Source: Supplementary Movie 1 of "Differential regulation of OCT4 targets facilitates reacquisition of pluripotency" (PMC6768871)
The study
The authors let mouse secondary induced pluripotent stem cells (iPSCs) differentiate by removing 2i/LIF for set times, reseed them as single cells in serum/LIF with or without doxycycline, and test whether they return to pluripotency. Doxycycline switches on Oct4, Sox2, Klf4 and c-Myc (OSKM) transgenes.

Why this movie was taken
It is the 0 h differentiation, plus doxycycline condition of the live lineage tracking. Cells were seeded at very low density on mouse embryonic fibroblast feeders. Red is constitutive nuclear RFP, marking the iPSC line; green is the Nanog::GFP reporter (GFP replacing one Nanog allele) in live frames, and NANOG antibody staining in the final frame; red and green overlap looks yellow. The picture is a 5 × 5 grid of connected fields, 20× objective. Live frames at 0, 12, 24, 36, 48, 72 and 96 h, then the stained frame at 96 h; times are printed. Methods say imaging began 6 h after seeding. No scale bar.

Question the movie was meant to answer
How do single reseeded cells and their descendants grow, and what happens to their Nanog signal over 96 h?

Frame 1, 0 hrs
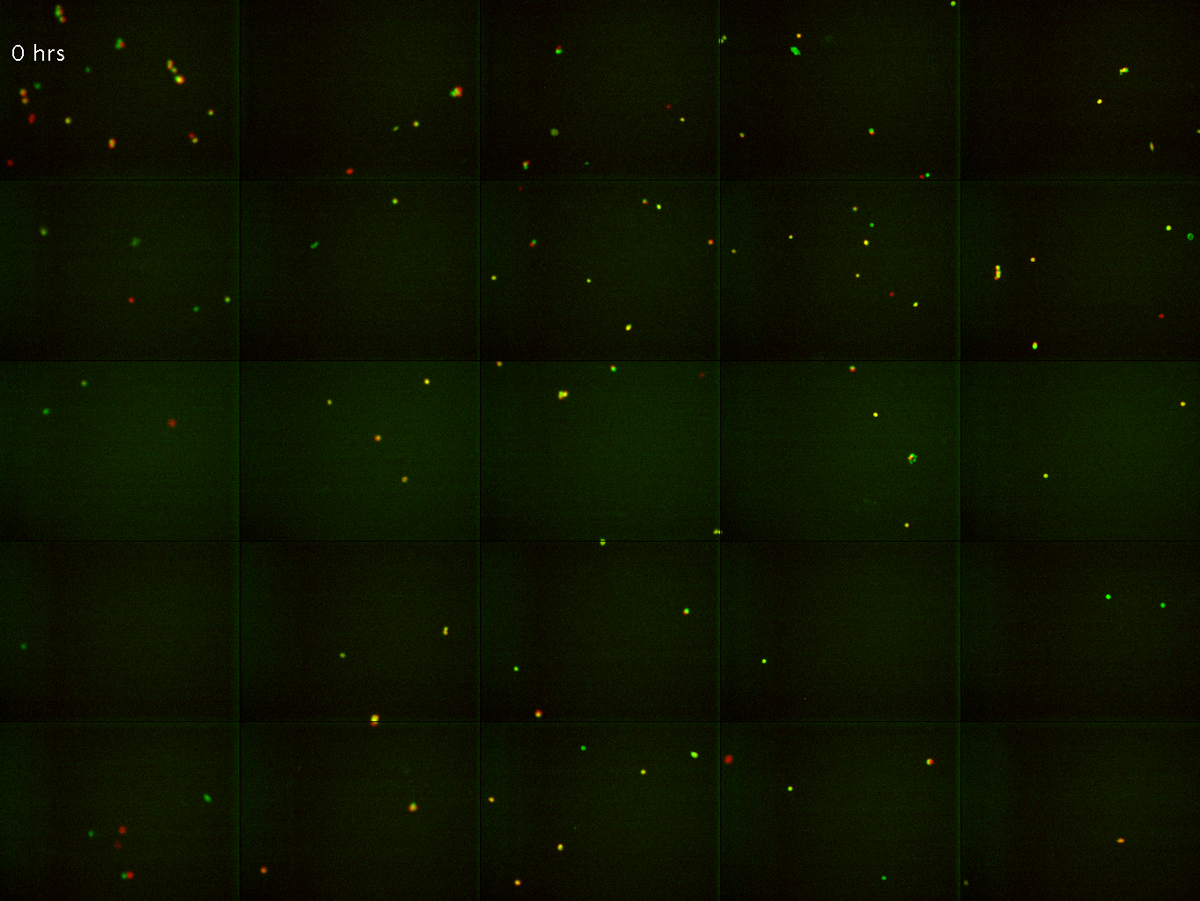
These are mouse iPSCs that have not begun differentiating: at 0 h of 2i/LIF withdrawal they should still be naive pluripotent. In that state OCT4, SOX2, NANOG and KLF factors sustain one another's transcription, supported by LIF-STAT3 signalling, while 2i blocks the MEK/ERK pathway that pushes cells toward differentiation. Reseeding in serum/LIF removes the MEK block, and in other mouse ES cell work this makes NANOG vary more from cell to cell. Here doxycycline adds transgenic OSKM, so the cells serve as a reference for how well an undifferentiated cell founds a NANOG-positive clone. The unlabelled feeders, unseen here, supply attachment and secreted factors.

At the first time point, probably about 6 h after plating, the founders are mostly isolated single cells with a few pairs or small clumps. The spacing would favour clonal growth, provided the cells have attached and stay where they are, which one frame cannot show. About three quarters of the labelled objects carry both nuclear RFP and Nanog::GFP, so the Nanog locus was active in them, at least until recently: in another Nanog-GFP line, GFP outlasts NANOG [PMC3602340]. Others show mainly RFP, suggesting low Nanog or reporter output. Spots with GFP-channel signal but little RFP are ambiguous: weakly RFP-expressing iPSCs, or autofluorescent dying cells. Survival and division cannot be judged yet; single-cell plating usually costs many cells.

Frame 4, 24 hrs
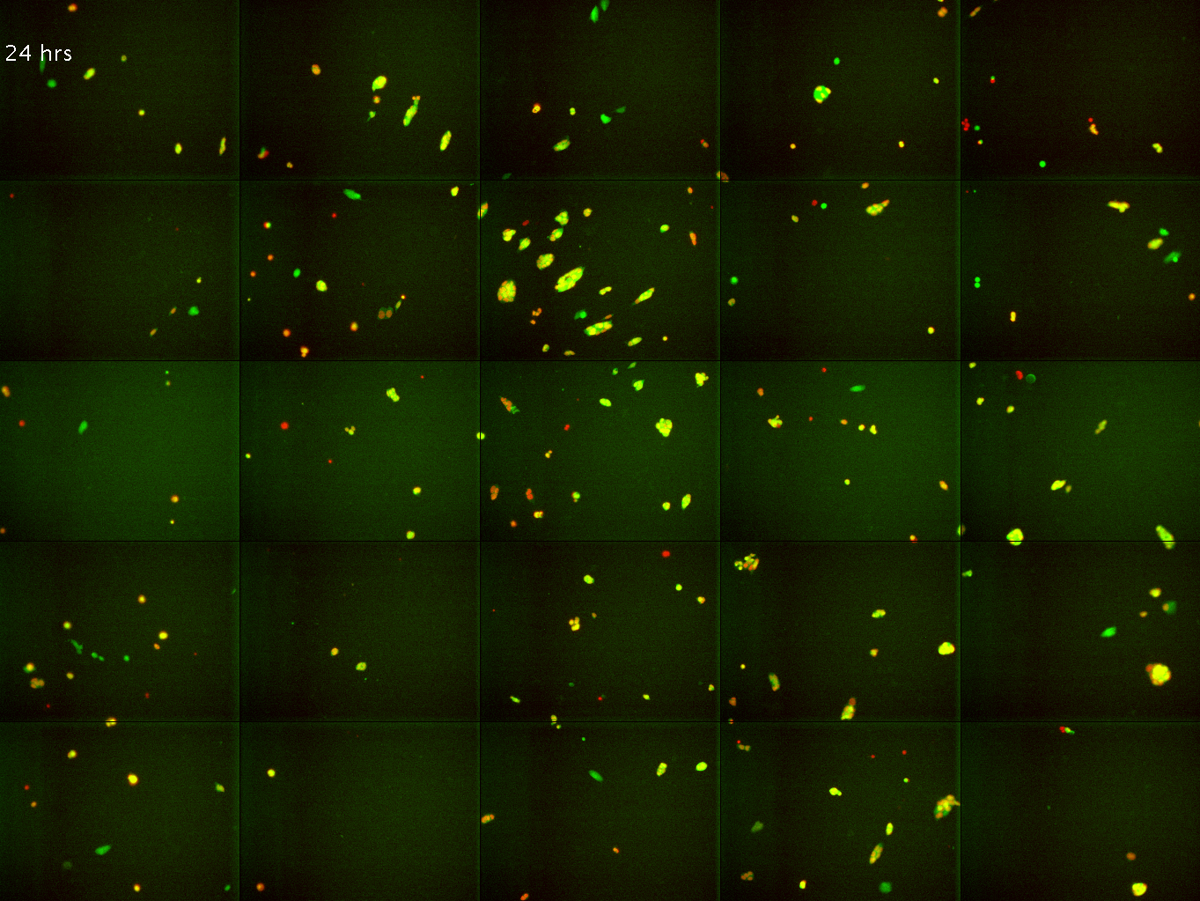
The iPSCs have settled and begun clonal growth with Nanog::GFP on in most groups. Much of the settling happens by 12 h. Only about a quarter of the first objects have a counterpart in place then, while the crowded central field goes from about 8 scattered objects to about 20 objects, several already multicellular. Division cannot place that many new groups so quickly, so late settling or movement of loosely attached cells is likelier, and survival of the first founders cannot be counted.

From 12 h the cells hold their ground, and many groups can be followed through 18 h to 24 h. The matched ones enlarge about 1.7-fold in area from 12 to 24 h, consistent with about one division. A model of mouse ES cells in serum/LIF used mean cycles of 8.5 h for Nanog-high and 13.5 h for Nanog-low cells [PMC5543144]; the largest groups may have started as clumps or merged. Tight packing is probably E-cadherin adhesion, which makes ES cells form tight colonies [PMC1762325], and the shared elongation of neighbouring groups probably follows aligned feeders underneath.

Outcomes are uneven: single cells persist, and a few small groups show mostly RFP with weak GFP, so Nanog-low cells can apparently divide too. Whether OSKM is helping cannot be judged without the no-doxycycline condition.

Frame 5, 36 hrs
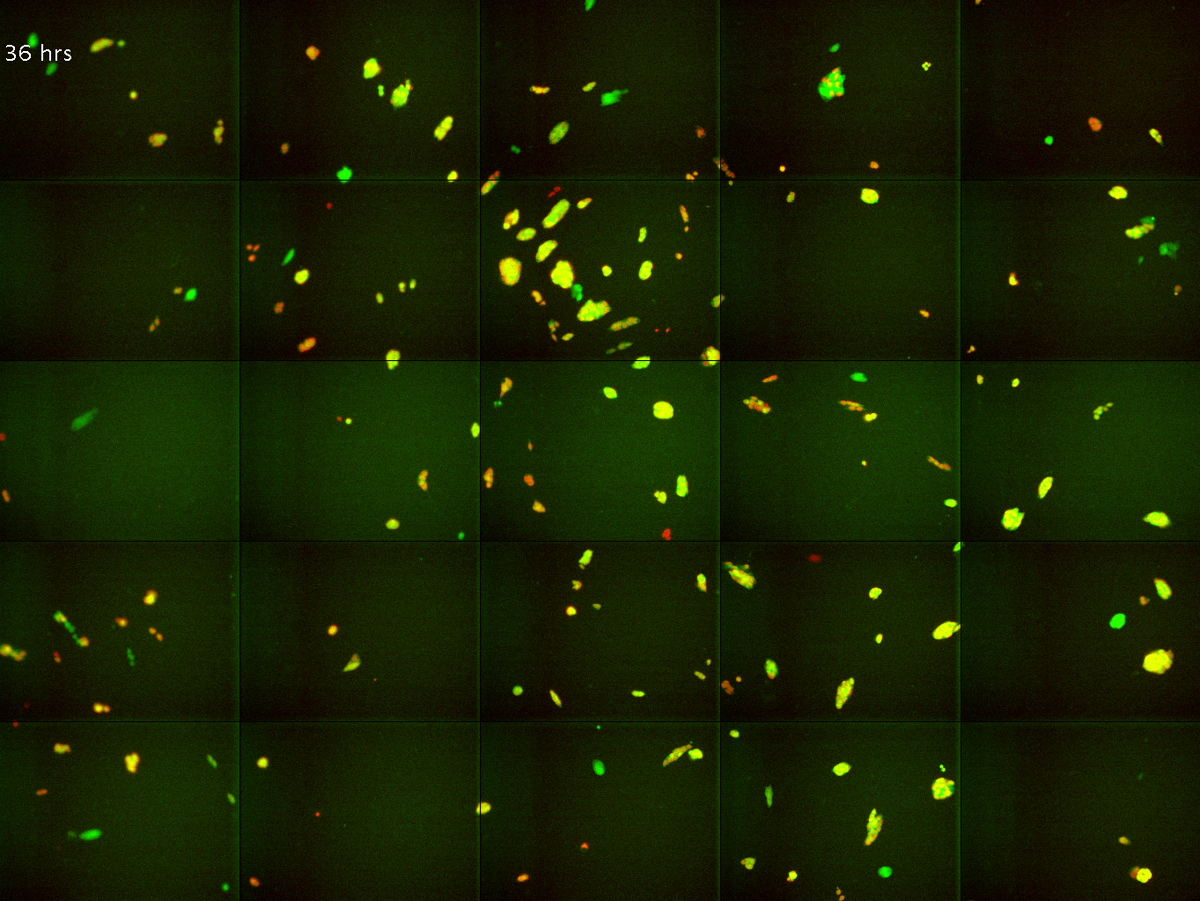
Established iPSC colonies are expanding and compacting while keeping Nanog::GFP on. Many 24 h groups can be matched now after a small shared shift, so these colonies, though not individual cells, can be followed over this interval. Matched groups enlarge about 1.6-fold in area, consistent with about one more division. In the crowded central field an elongated group has rounded up, and a lobed cluster below it is now smooth-edged, probably because E-cadherin junctions and cortical tension draw the cells into a domed mass. Doming would make area underestimate cell number.

The amount of Nanog::GFP does not predict growth here. RFP-dominant groups with weak GFP are often small, but those that can be followed enlarge as much as the strongly GFP-positive ones, about 1.7-fold against 1.6-fold. Low NANOG therefore does not visibly slow established groups. Loss falls mainly on small objects: several RFP-bright single cells have disappeared, probably by death or detachment, although movement out of view is possible. Surviving groups keep nearly the same GFP-to-RFP balance, so the Nanog differences between clones persist over these 12 h.

Several GFP-dominant objects persist and grow, and one has spread out, so dying cells cannot explain them all; weakly RFP-expressing iPSCs are favoured, though autofluorescent feeders remain possible for a spread one.

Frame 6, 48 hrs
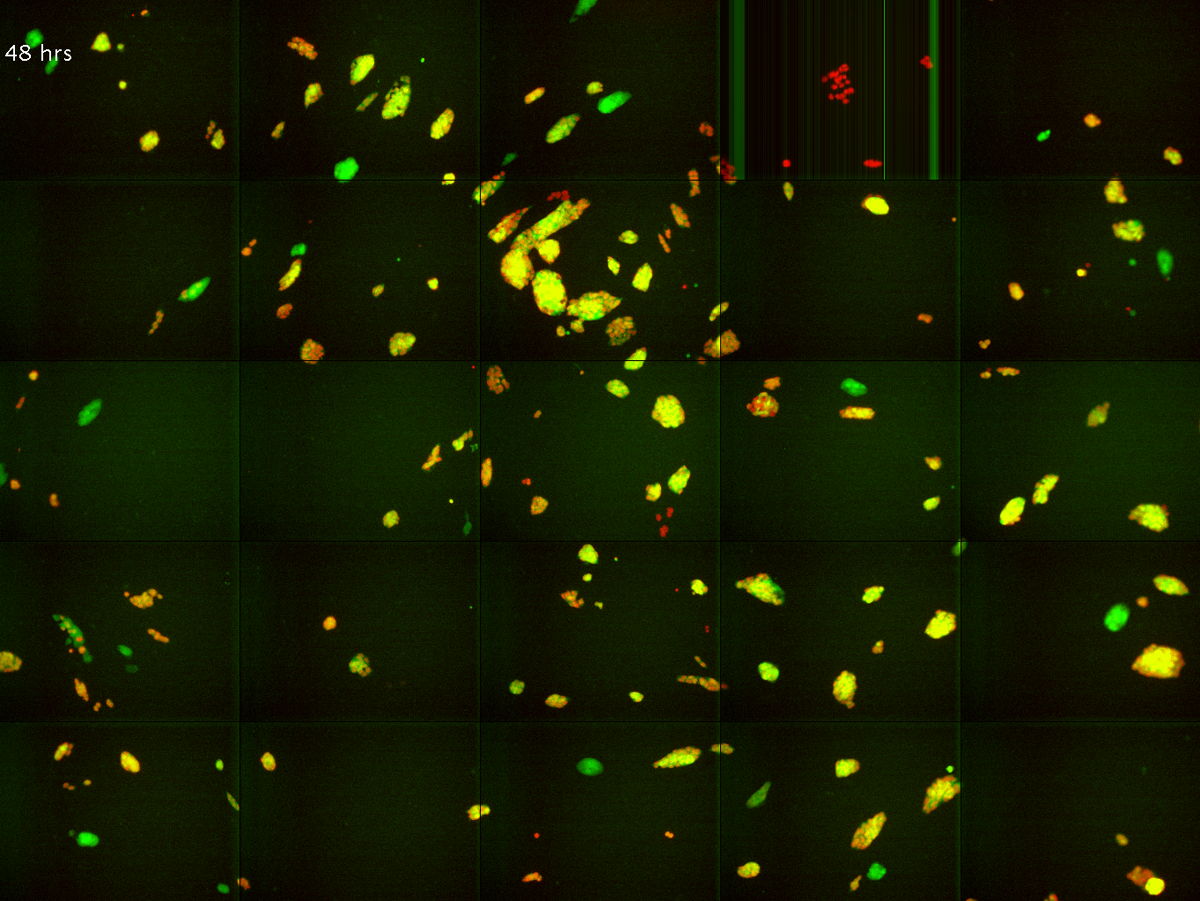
The iPSC colonies keep growing, about 1.7-fold in area where they can be matched, and many are now large enough to meet. In the crowded central field, an elongated colony has lengthened and joined a rounded neighbour, so later area there cannot be assigned to one founder. Most colonies retain Nanog::GFP, but RFP-dominant nuclei now stand out at many rims and throughout some flatter colonies. This is mostly persistence of earlier differences: colonies that were RFP-dominant at 36 h have almost the same mean GFP now, and strongly GFP-positive ones are not dimmer. A general drift from naive pluripotency is therefore not visible. NANOG could still be lower in some rim cells, but thicker centres also stack more GFP.

Below the centre, a tight RFP-only group has loosened into several scattered small groups while covering about twice the area. These Nanog-low cells are alive, probably dividing and perhaps less adhesive.

Several GFP-dominant objects have grown into larger, smooth-edged colonies. They are therefore probably iPSC clones with weak or silenced RFP; autofluorescent feeders now look unlikely for these.

In one top-row field the GFP image failed, so its red-only colonies do not show Nanog loss. The largest was among the most GFP-bright at 36 h; it looks loose here only because RFP-negative members are invisible.

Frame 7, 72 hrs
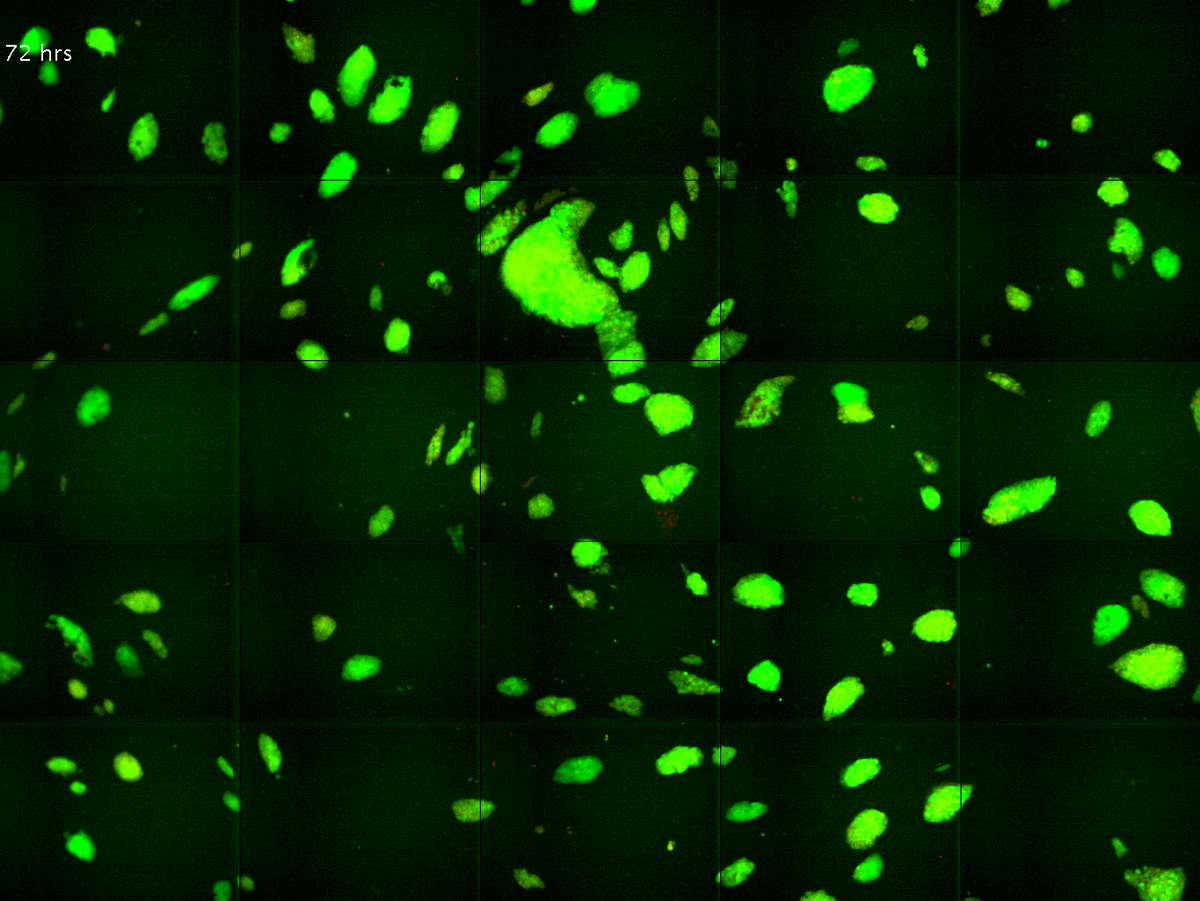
The iPSC colonies have grown and begun to fuse, and Nanog::GFP remains on in nearly all of them. Isolated colonies have doubled in area in 24 h, slower than the 1.7-fold per 12 h before. That fits thickening into domes, although slower division is possible. In the crowded central field, several colonies have become one continuous crescent, probably as E-cadherin junctions form between touching rims and surface tension smooths the mass. Elsewhere, a GFP-dominant colony has met an RFP-positive neighbour, yet each keeps its own half, so joined clones do not necessarily mix quickly.

The overall shift toward GFP is not evidence of rising Nanog transcription. RFP has dimmed in almost every colony together, even in the RFP-only group, and the RFP-channel background has fallen too. A changed acquisition or display setting is therefore likelier than bleaching or silencing alone. Colonies that were RFP-dominant at 48 h now look green, but the RFP-positive colonies have shifted together and largely keep their order, so this does not show recovery of Nanog. In the field where GFP imaging failed, the large colony is strongly GFP-positive, as it was at 36 h, so its Nanog state need not have changed.

The RFP-only group below the centre persists as a faint, flat patch without evident GFP, so it has not recovered reporter expression, even with doxycycline.

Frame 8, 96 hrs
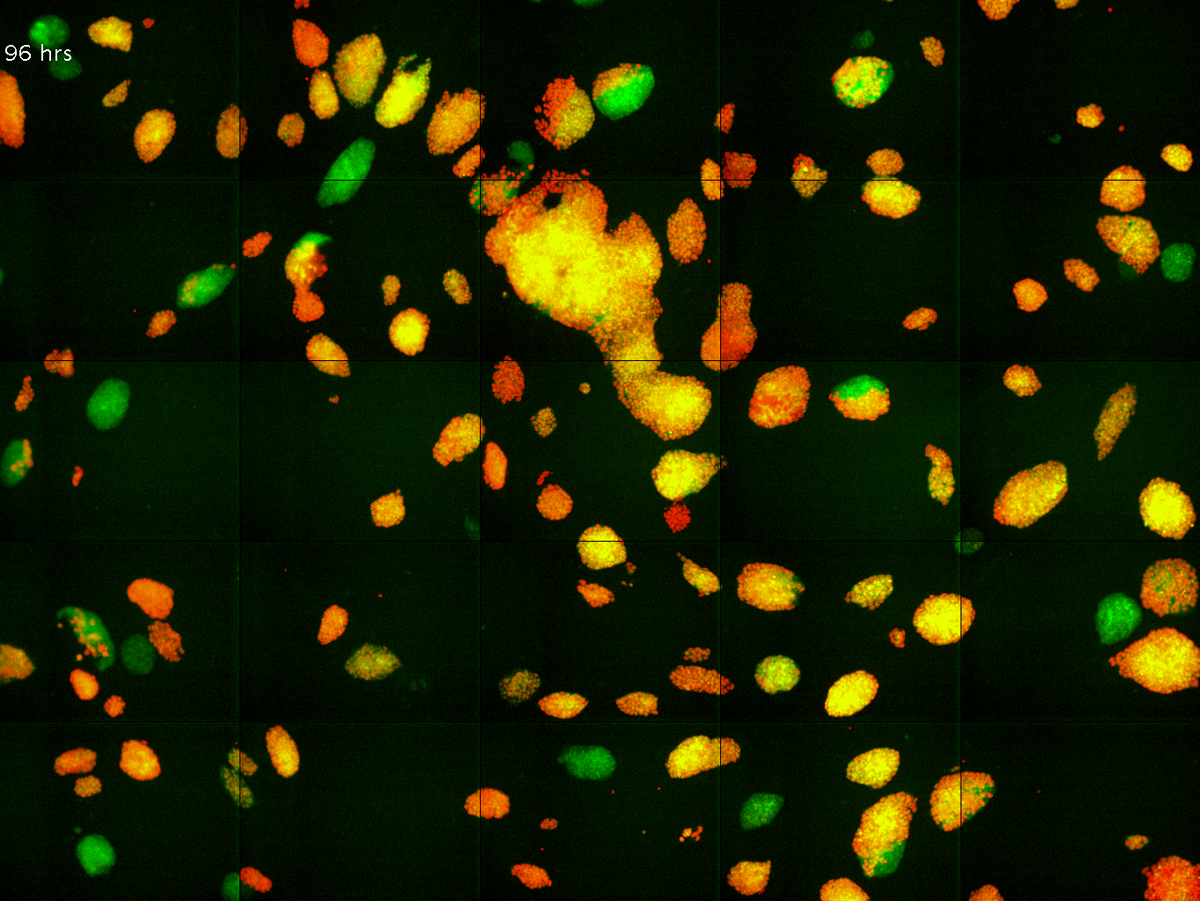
The iPSC clones keep proliferating, and the largest are fusing into one multi-clone mass. Colonies that stay separate enlarge about 1.75-fold in area over 24 h, less than in the previous day, consistent with further thickening or slower growth. The central crescent has absorbed the colonies in its hollow and bridged to the colony below, and two touching colonies beneath that have merged. This is probably E-cadherin contact between growing rims, so its area no longer reports one founder's output.

RFP is bright again in nearly every RFP-positive clone at once, which supports changed acquisition or display, not bleaching or silencing, as the cause of the 72 h dimming. GFP has dimmed by about one third in both RFP-negative and RFP-positive colonies, so the overall shift cannot be read as Nanog loss. Most GFP-dominant colonies still lack clear RFP, supporting stable RFP silencing.

Within this frame, thick centres carry strong green signal, while some rims and loose fringes are RFP-dominant, consistent with lower NANOG or fewer cell layers. The RFP-only group persists as a compact cluster of many nuclei with very little GFP. It has grown to more than twice its 48 h area, so its earlier scattering was not lasting and these reporter-low cells kept dividing. The paired clones still keep separate halves. If this is the live frame, NANOG staining should test these differences.

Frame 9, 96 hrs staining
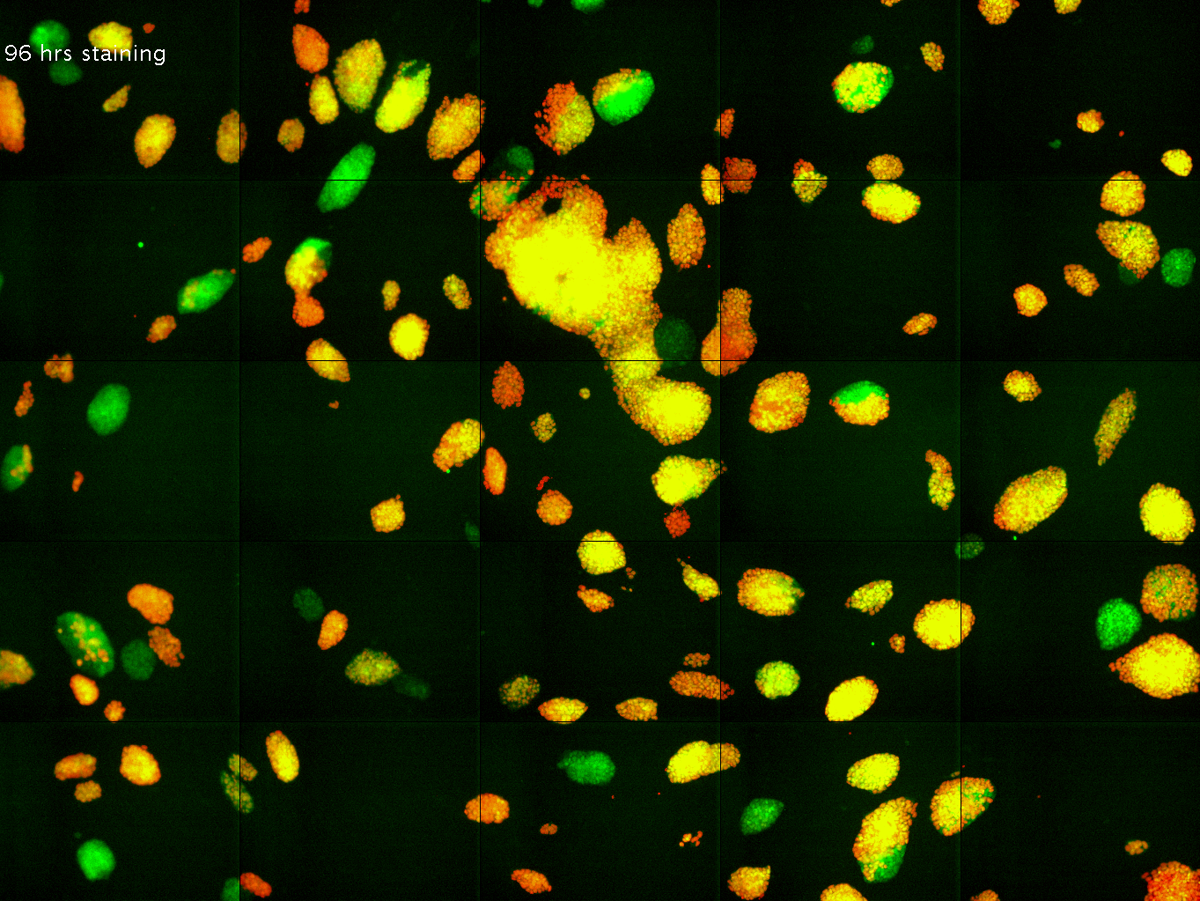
Fixed and stained for NANOG, nearly all the iPSC clones carry green signal, so most descendants probably remained pluripotent-like through 96 h of serum/LIF plus doxycycline. Colony outlines and positions barely change, as expected for the same fixed cells. The stained signal follows the live Nanog::GFP almost colony for colony, with a modest added amount. Much of it could therefore be GFP that survived fixation, and the agreement is weak independent evidence for the protein. GFP is also a generous marker: in another Nanog-GFP line more cells were GFP-positive than NANOG-positive, because GFP is long-lived [PMC3602340].

The clearest antibody signal lies in three dim colonies that had little or no RFP or GFP in the live frame, one beside the central mass's bridge. Their signal is grainy at about nuclear size, which fits nuclear NANOG in clones with silent reporters, although antibody background is possible. RFP tracking would miss them. GFP-dominant colonies also gain signal without clear RFP, supporting RFP-silenced iPSC clones.

The compact RFP-dominant group below the centre rises from almost nothing to a weak signal, dimmer than the stain-only colonies. Its NANOG is probably low, but it cannot be called absent, because nearly every colony gains some signal. Some rims remain RFP-dominant. OSKM's contribution still needs the no-doxycycline comparison.

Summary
Undifferentiated iPSCs should start with OCT4, SOX2, KLF factors and NANOG sustaining one another. LIF and doxycycline-induced OSKM support that network here, while the loss of 2i permits MEK/ERK signalling. At 0 h the founders are mostly isolated cells, about three quarters with both RFP and Nanog::GFP. By 12 h many new groups have settled, several already multicellular. From then on they hold position and grow. Between 24 and 36 h matched colonies enlarge about 1.6-fold and some round up, probably through E-cadherin adhesion and cortical tension.

From 48 h crowded colonies join, and by 96 h the central clones form one multi-clone mass. Area growth slows to about 2-fold and then 1.75-fold per day, probably partly through doming. Some early RFP-bright cells disappear, but RFP-dominant colonies that persist grow about as fast as the others in area through 48 h. Nanog::GFP stays on in most colonies, and differences between clones largely persist. RFP dims at 72 h and returns at 96 h, probably through acquisition or display changes, so absolute brightness cannot be compared over time. At 96 h the stained signal follows the live reporter closely, so residual GFP may contribute.

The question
The movie answers this partly. Surviving cells form expanding colonies that mostly keep Nanog signal: colonies matched between frames show the growth, and the staining is consistent with NANOG protein at the end. A minority stay reporter-low.

Fate per founder is less clear. Only about a quarter of the 0 h objects have a counterpart at 12 h, so survival and plating efficiency cannot be counted here, and later fusion mixes clones. Individual cells inside thick colonies are unresolved, and one field lacks usable GFP at 48 h.

The companion movies give some context. Undifferentiated cells without doxycycline also form large, mostly NANOG-positive colonies, so OSKM is not needed for that. More of their RFP-positive colonies stain weakly (13 of 77 against 2 of 99 here, at one cutoff), but display settings may differ. After 48 h of differentiation with doxycycline, many large colonies lack Nanog::GFP, so the high retention here probably reflects the undifferentiated start.

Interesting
First, several GFP-dominant colonies grow without clear RFP, while three dim colonies become evident only after staining. The former are probably RFP-silenced iPSCs (fairly confident); the latter may express the non-reporter Nanog allele, or reflect antibody background (unsure). Similar stain-only colonies occur without doxycycline, so OSKM is not required. Genotyping picked colonies, allele-specific Nanog RNA FISH and secondary-only controls would test this.

Second, some two-part colonies at 96 h trace to separate neighbours at 48 h and keep distinct halves, so cells apparently mix little after fusion (fairly confident). One finely mosaic colony was already mosaic by 24 h, so it may come from mixed founders or early RFP silencing. Barcoded clones with frequent imaging would distinguish these.

Third, the RFP-dominant group below the centre has almost no GFP from 24 h on. It loosens at 48 h, is compact again by 96 h, grows more than five-fold in area from 36 to 96 h, and stains weakly. It may be a persistent NANOG-low state that still proliferates and recovers adhesion (moderately sure of low NANOG, unsure of its identity). Staining for OCT4, E-cadherin and differentiation markers, then replating it in 2i/LIF, would test this.

